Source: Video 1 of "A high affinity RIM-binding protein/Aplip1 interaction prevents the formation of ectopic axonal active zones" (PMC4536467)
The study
The authors ask how scaffold proteins of the presynaptic active zone, the site of neurotransmitter release, travel along the long axons of Drosophila neurons. They combine live imaging in intact third-instar larvae with genetics, protein-binding assays and crystal structures.

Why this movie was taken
It follows two scaffold proteins, Bruchpilot (BRP) and RIM-binding protein (RBP), in axons of a living, desflurane-anaesthetised larva. BRP carries GFP (genomic construct); RBP carries cherry (UAS construct, motor neuron driver OK6-Gal4). No transport mutation is listed for this genotype. Display colours are not stated, but are presumably green for BRP and red for RBP, so overlap would look yellow. Single panel, confocal time-lapse; the methods say axons were imaged just after leaving the ventral nerve cord. 0.6 s per frame, 143 frames (about 85 s if none are missing), played at 7× real time. No scale bar or clock is visible in the two frames checked, and the side towards the cell body is not marked.

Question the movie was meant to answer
Do BRP and RBP spots move along the axon, in which direction, and do the two labels move together or separately?

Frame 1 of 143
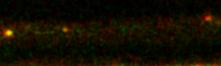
A larval motor neuron builds its active-zone scaffold proteins in a cell body in the ventral nerve cord, yet needs them at synapses on distant body-wall muscles. At those release sites BRP forms the elongated core of the scaffold, and RBP binds calcium channels and helps couple them to vesicle release. In axons generally, kinesins carry cargo along microtubules toward the terminal and dynein carries it back. The open question is whether BRP and RBP travel as one preassembled package or separately and meet at the synapse.

Here, just outside the nerve cord, the axons hold most of the detectable scaffold in a few compact, widely spaced puncta above a weak haze, which suggests packaged cargo rather than mainly freely diffusing protein. The brightest punctum and a smaller one nearby carry both BRP-GFP and RBP-cherry, while a distant one is dominated by RBP. That imbalance could reflect different cargo composition or extra RBP from the UAS construct. Because only RBP is restricted to OK6 neurons, a BRP-only spot could lie in a different axon.

Overlap at this resolution shows proximity, not binding. A single frame cannot show movement; shared travel would be the stronger evidence for a common carrier.

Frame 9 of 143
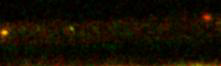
The small BRP/RBP punctum behaves like motor-driven cargo: after about 3 s of waiting it sets off around frames 5 to 6 and runs toward the distant RBP-rich one, covering most of its distance in about 2 s. Before that it slips slightly toward the brightest punctum, but both large puncta slip the same way over those frames, so most of this is tissue drift and it is not good evidence of a reversal. The run itself cannot be drift: the carrier closes on the RBP-rich punctum, which barely moves after the early shift, while the brightest punctum shifts slightly the other way. Kinesin or dynein has probably gained the upper hand on this carrier, although the motors are unseen and the cell-body side is unknown.

The small punctum shows both labels at first, and its RBP signal weakens during the run. That need not mean separation, because the label balance flickers in all three puncta. The brightest punctum also keeps both labels, but its small shift is no test of shared transport.

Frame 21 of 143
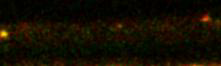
The small punctum now makes a sustained one-way run, as expected for cargo pulled along a microtubule by a dominant motor team. Over about 7 s it keeps moving toward the RBP-rich punctum, closing roughly a third of the gap without turning back. Its pace varies: it advances slowly until about frame 13, roughly twice as fast until frame 19, then slows again. Such changes could reflect motors detaching, opposing motors engaging or local crowding.

BRP and RBP signals both recur along this one track. RBP is clear again by frame 11, and neither label leaves a separate trail, so the earlier RBP weakening was probably fluctuation rather than separation. This strengthens the case for one shared carrier. Its overall dimming may mean that it is leaving focus.

The two large puncta shift only slightly, consistent with tissue drift. Both may be paused or tethered.

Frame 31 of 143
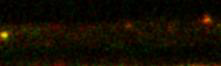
The small carrier slows and then stalls, so its run is interrupted well short of the RBP-rich punctum. It keeps advancing for about the first 2 s, slows to a crawl by frame 26, and holds roughly the same place from frame 28 to 31. The slight backward shift at the end is too small to call a reversal. A pause like this could mean that its motors have detached, that kinesin and dynein are pulling in balance, or that it has met an obstacle such as a microtubule end or a parked organelle; the movie cannot separate these.

RBP marks the carrier in most frames, while BRP is fainter and clearest around frames 21 and 28. Because BRP reappears at the same spot, fluctuating signal is likelier than loss of BRP.

The two large puncta remain parked, each still carrying both labels. Fainter RBP-rich spots appear in the axons, but none can be followed reliably enough to show RBP travelling alone.

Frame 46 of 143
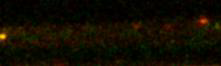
The small carrier ends its pause and resumes in the same direction, so the stall was a reversible stop rather than the end of its trip. It holds nearly still from frame 31 to about 39, creeps forward, then speeds up after frame 43, heading again toward the RBP-rich punctum. Both large puncta shift slightly the opposite way, probably mostly through tissue drift, so drift cannot explain the restart. The motors have probably re-engaged, or the carrier has passed an obstacle. Resuming its earlier direction suggests that the same motor team still dominates.

BRP and RBP both recur on the carrier during the pause and as it starts to move at frame 43, supporting one shared package. RBP dominates by frame 46, but similar swings occurred while it was parked, so this is not evidence of separation.

A faint RBP-rich spot recurs ahead of the carrier with little movement of its own, so it gives no evidence that RBP travels alone.

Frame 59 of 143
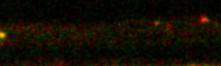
The small carrier turns its restart into a second sustained run, so one motor team still dominates after the pause. Over about 8 s it advances at every sampled moment, closing just under a third of its remaining gap to the parked RBP-rich punctum. Its pace is uneven: quick around frames 48 to 50, slower from about 53 to 57, then quick again by 59. The slow stretch falls short of a full stop and probably reflects changing motor engagement or local drag.

BRP and RBP travel along this track together: both are evident at frames 48, 50, 55 and 59, while the balance tips toward BRP at 53 and RBP at 57. Because the balance swings both ways on one advancing spot, the RBP dominance at frame 46 was not loss of BRP. This is the movie's best support so far for a shared carrier, though it cannot show direct binding.

The large puncta and the faint RBP-rich spot ahead stay nearly stationary, ruling out bulk drift.

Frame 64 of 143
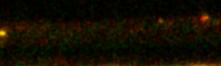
The small carrier keeps its direction but loses speed, so its second run is fading rather than reversing. It advances in small steps from frame 59 to 62 and barely moves by 64, averaging less than half its earlier pace and closing under a tenth of the gap to the RBP-rich punctum. All three puncta also shift slightly sideways together, which is tissue drift, but the large ones do not share its advance along the axon. The slowing probably means fewer engaged motors, stronger opposition from the other motor team, or local drag. The faint RBP-rich spot lies just ahead, so crowding is possible, but no contact is visible.

BRP and RBP still mark the carrier as it slows: both are present at frames 59, 60 and 64, with BRP favoured at 62 and RBP at 63. These brief swings on one continuous track again favour a shared package over separation.

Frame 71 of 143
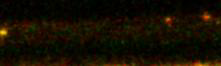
The small carrier recovers from its slowdown without reversing, so the fading run was another temporary loss of drive. It makes almost no net progress from frame 64 to 67, speeds up by frames 69 to 70, then barely advances at 71. Over about 4 s it closes a little over a tenth of the remaining gap to the RBP-rich punctum. Both large puncta shift slightly the same way, so drift adds a little, but the shrinking gap shows genuine transport. The same motor team has probably regained the advantage, although a passing obstacle could also explain the change.

BRP and RBP both mark the carrier through the slow phase; RBP dominates at frame 69, but BRP is evident again at 70, which again argues against separation. At frame 71 the carrier looks brighter, with an RBP-rich lobe beside it, about where the faint RBP-rich spot lay ahead. The two may simply overlap optically, or the carrier may be in better focus; merging would need sustained joint movement to support it.

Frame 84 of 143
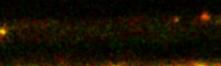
The small carrier makes its second full stop, then starts again in the same direction, so stop-and-go travel with a persistent bias now looks characteristic of this cargo. It stays put for about 5 s, from frame 71 to 80, edges forward by 82, and by 84 has jumped ahead, closing about a quarter of the remaining gap to the RBP-rich punctum. The large puncta shift slightly the opposite way, too little to explain the jump. The carrier probably stayed tethered or had its motors balanced, until the earlier motor team regained control or an obstacle cleared.

It stops level with the faint, parked RBP-rich spot that lay ahead of it, slightly to one side. When the carrier moves off at frames 82 to 84, RBP signal stays behind at that site, so the two did not merge and the earlier lobe was overlap. A crowded stretch there might have held the carrier, but its first stop, around frame 31, had no such neighbour.

BRP and RBP are both evident through most of the pause. BRP is favoured at 80 and 82, but RBP is clear again at 84, so the restart again fits a shared package. RBP lies slightly behind BRP at 84, but the faint RBP-rich spot just behind could add to this.

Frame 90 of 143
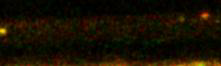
The small carrier completes another short burst and then stops again, so its drive still comes in bouts with the same directional bias. It advances from frame 84 to 87, in just under 2 s closing about a fifth of the remaining gap to the parked RBP-rich punctum. It then holds its place through frame 90, with only jitter. Both large puncta stay essentially still, so drift explains neither the burst nor the stop. The motors probably lost their grip or came into balance again. The carrier is still clearly separate from the parked punctum, so contact with it did not cause the stop. The faint RBP-rich spot beside its previous stop stays behind, weak and parked, with no clear BRP, so the carrier passed it without taking it along.

BRP and RBP remain together on the carrier: both dim at frame 85, BRP is favoured at 87, and RBP is evident again from 88. RBP sits slightly behind BRP at frames 84 and 86, but the parked RBP-rich punctum shows a similar offset. It is therefore more likely a fixed shift between the channels than a lag or separation.

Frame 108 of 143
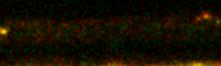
The small carrier breaks its pause with another fast run, then parks almost beside the RBP-rich punctum. It holds until about frame 93, edges forward by 96, then jumps ahead by 99, covering most of the interval's travel in under 2 s. In all it closes about two thirds of the remaining gap. No bright spot is left at its old position, so this is very likely the same carrier. From frame 99 to 108, about 5 s, the two spots keep nearly constant spacing and, where sharpest, remain separate peaks, so they have not visibly fused. The parked punctum might mark a crowded or blocked stretch, but the carrier also stopped well away from it, and the two could lie on different microtubules or in neighbouring axons.

Both labels can be made out on the carrier at frames 90, 96 and 99. RBP is favoured at 93, 102 and 105, but BRP is plain at 103 and 104, so the balance keeps swinging and BRP has not been lost.

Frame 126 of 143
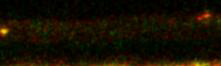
The small carrier stays parked beside the RBP-rich punctum for this whole interval, about 11 s. With the wait since frame 99, that makes roughly 16 s, its longest stop so far. It only jitters by amounts close to the flicker, and the large puncta hold their places too. The two neighbours blur together at frames 114 and 123 but are separate peaks again at 117 and 126, so they have not visibly fused. This longer stop could mean tethering, balanced motors or a blocked stretch near the parked punctum. One long stop cannot choose among these, and earlier pauses also ended after no visible change.

BRP and RBP can both be made out on the parked carrier at frames 108, 117 and 120, so the strong RBP bias at 105 was not lasting loss of BRP. RBP dominates again at 126, but a single frame, with an RBP-rich neighbour adjoining it, does not show separation.

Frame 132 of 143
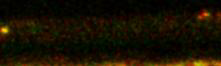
The small carrier stays parked beside the RBP-rich punctum without starting another run. Their spacing narrows by only about a tenth between frames 126 and 132, little more than its usual jitter. The carrier edges forward very slightly, but two fainter parked spots, one behind the pair and one beyond it, shift the same way, so tissue drift accounts for most of this. The motors therefore show no clear step here; the carrier is still tethered, balanced or blocked. The two remain distinct lobes at 132, so fusion is still unsupported.

BRP is again detectable with RBP on the carrier at frames 127, 128 and 130, so its RBP dominance at 126 was another transient swing. The RBP-rich punctum also carries BRP, clearest at 127 and 132.

At 132 BRP lies slightly to the far side of RBP on this nearly stationary punctum. A smaller offset in the same direction is its usual state, so this reflects channel misalignment and signal flicker rather than transport of one label away from the other.

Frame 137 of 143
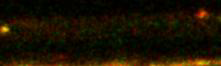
The large RBP-rich punctum, so far parked, now moves: after frame 133 it slides back toward the small carrier, covering about half its own apparent width by frame 137. The carrier itself holds its place as a shoulder, so the closing gap comes from the larger cargo. The distant brightest punctum and two faint parked spots do not share this shift; if anything they move slightly the other way, which makes bulk drift an unlikely cause. The larger cargo may be slackening on a tether, or taking a slow motor-driven step opposite to the carrier's earlier runs, so being parked does not mean being permanently fixed.

By frame 137 the two are barely resolvable, the tightest approach so far. Fusion remains only one possibility: two cargoes closer than the resolution limit, perhaps on separate microtubules, would look the same, and only sustained joint movement would favour true attachment.

RBP dominates the combined spot, with weaker BRP recurring in it, so neither protein is seen leaving alone.

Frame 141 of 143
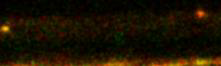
The RBP-rich punctum completes its backward slide and now lies over the place where the small carrier was parked, so the two look like one compact spot. It keeps moving from frame 137 to about 139, then settles. From 139 to 141 no second peak reappears, so the two stay within the resolution limit for over a second. The combined spot keeps roughly the total signal that the separate pair had, so the carrier is probably still there, hidden by overlap, rather than gone. They may be docked, fused, or simply overlapping on separate tracks. The brightest punctum does not follow this movement. No joint run has yet shown that the two cargoes are attached.

BRP recurs with RBP in the combined spot, clearest at frames 138 and 140, and RBP dominates again at 141. The faint spot just beyond it, which looks BRP-rich at 139 and 140, is a parked punctum that has been detectable there throughout the movie and usually carries both labels. It was RBP-rich at 133, so this is label flicker and not BRP travelling alone.

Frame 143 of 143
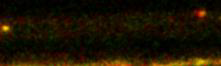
The small carrier and the RBP-rich punctum remain one compact spot to the end, so the movie leaves open whether they have joined or merely overlap. At frame 143 an RBP-rich flank shows on the side the carrier came from, beside a compact core with both labels. This is weak evidence that the carrier is reappearing, because the RBP-rich punctum had a similar, smaller RBP offset on that side before the carrier arrived, and BRP shows no second peak. The distant brightest punctum stays parked with both labels, and the faint two-label spot near the field's edge is still parked there.

Over about 85 s, this movie's strongest evidence is one small carrier on which BRP and RBP recur together through repeated runs and pauses, all in one direction once drift is allowed for. That favours shared, motor-driven transport, with no convincing separation. It does not show direct binding. The cell-body side is not marked, so direction is not shown here. Similar stop-and-go spots run the same way in two companion movies labelled anterograde, which makes anterograde transport likely if all were mounted alike.

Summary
Motor neurons make BRP and RBP in the nerve cord and must deliver both to distant synapses. In these axons the visible scaffold sits mainly in compact puncta above a weak haze. Two large puncta stay parked for most of the movie, as do two fainter spots, while one small punctum behaves like motor-driven cargo. It sets off at about 3 s toward the RBP-rich punctum; its slight earlier slip the other way is mostly tissue drift. It runs until about 16 s, pauses until about 23–25 s, and advances unevenly until about 42 s. It then stops until about 47 s, level with a faint parked RBP-rich spot that it later leaves behind. It moves in bursts up to about 59 s, then parks beside the RBP-rich punctum. From about 79 to 83 s that larger punctum slides back onto the carrier's place, and the two can no longer be resolved. The motors are unseen; kinesin and dynein on microtubules are the likely drivers. BRP and RBP signals recur on the carrier throughout, although their balance flickers.

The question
Partly answered. One small spot clearly moves along the axon: compare its positions at frames 1, 46, 84 and 126, while the large puncta shift only slightly. All its clear runs head toward the RBP-rich punctum. The cell-body side is not marked, but similar spots run the same way in two companion movies labelled anterograde, so anterograde transport is likely rather than shown. BRP and RBP most likely move together: each label alone traces the same path for the first 59 s or so, and both appear on the advancing carrier at frames 48, 50, 55, 59 and 84. RBP-dominated frames such as 46 are followed by BRP's return, and neither label leaves a separate trail. This is one carrier, and shared travel does not prove direct binding.

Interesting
1. The carrier resumes in its earlier direction after each long pause (frames 31–43, 71–82, 87–96). One motor team may stay dominant through stops; in purified vesicles, opposing motors add pauses without slowing the runs (PMC10662051). Confidence is moderate, from one track. Test: track many carriers with the cell-body side marked, in kinesin or dynein mutants.

2. The large RBP-rich punctum, parked for about 79 s, then slides back by roughly its own apparent width (frames 133–139) while the other parked spots do not. Large cargo may be loosely tethered or only temporarily stalled, and may meet smaller carriers this way. Confidence is moderate for the movement and low for the cause. Test: longer recordings with microtubules and mitochondria co-imaged, looking for joint runs after such encounters.

3. Parked spots differ in composition: the distant punctum is richer in RBP than the brightest one (frames 1, 84, 143), and a faint parked spot shows RBP with no clear BRP (frames 46, 59, 90). RBP overexpression, differences between axons or focus could explain this. Confidence is low. Test: tag both proteins at their endogenous loci, capture channels simultaneously and swap the fluorophores.

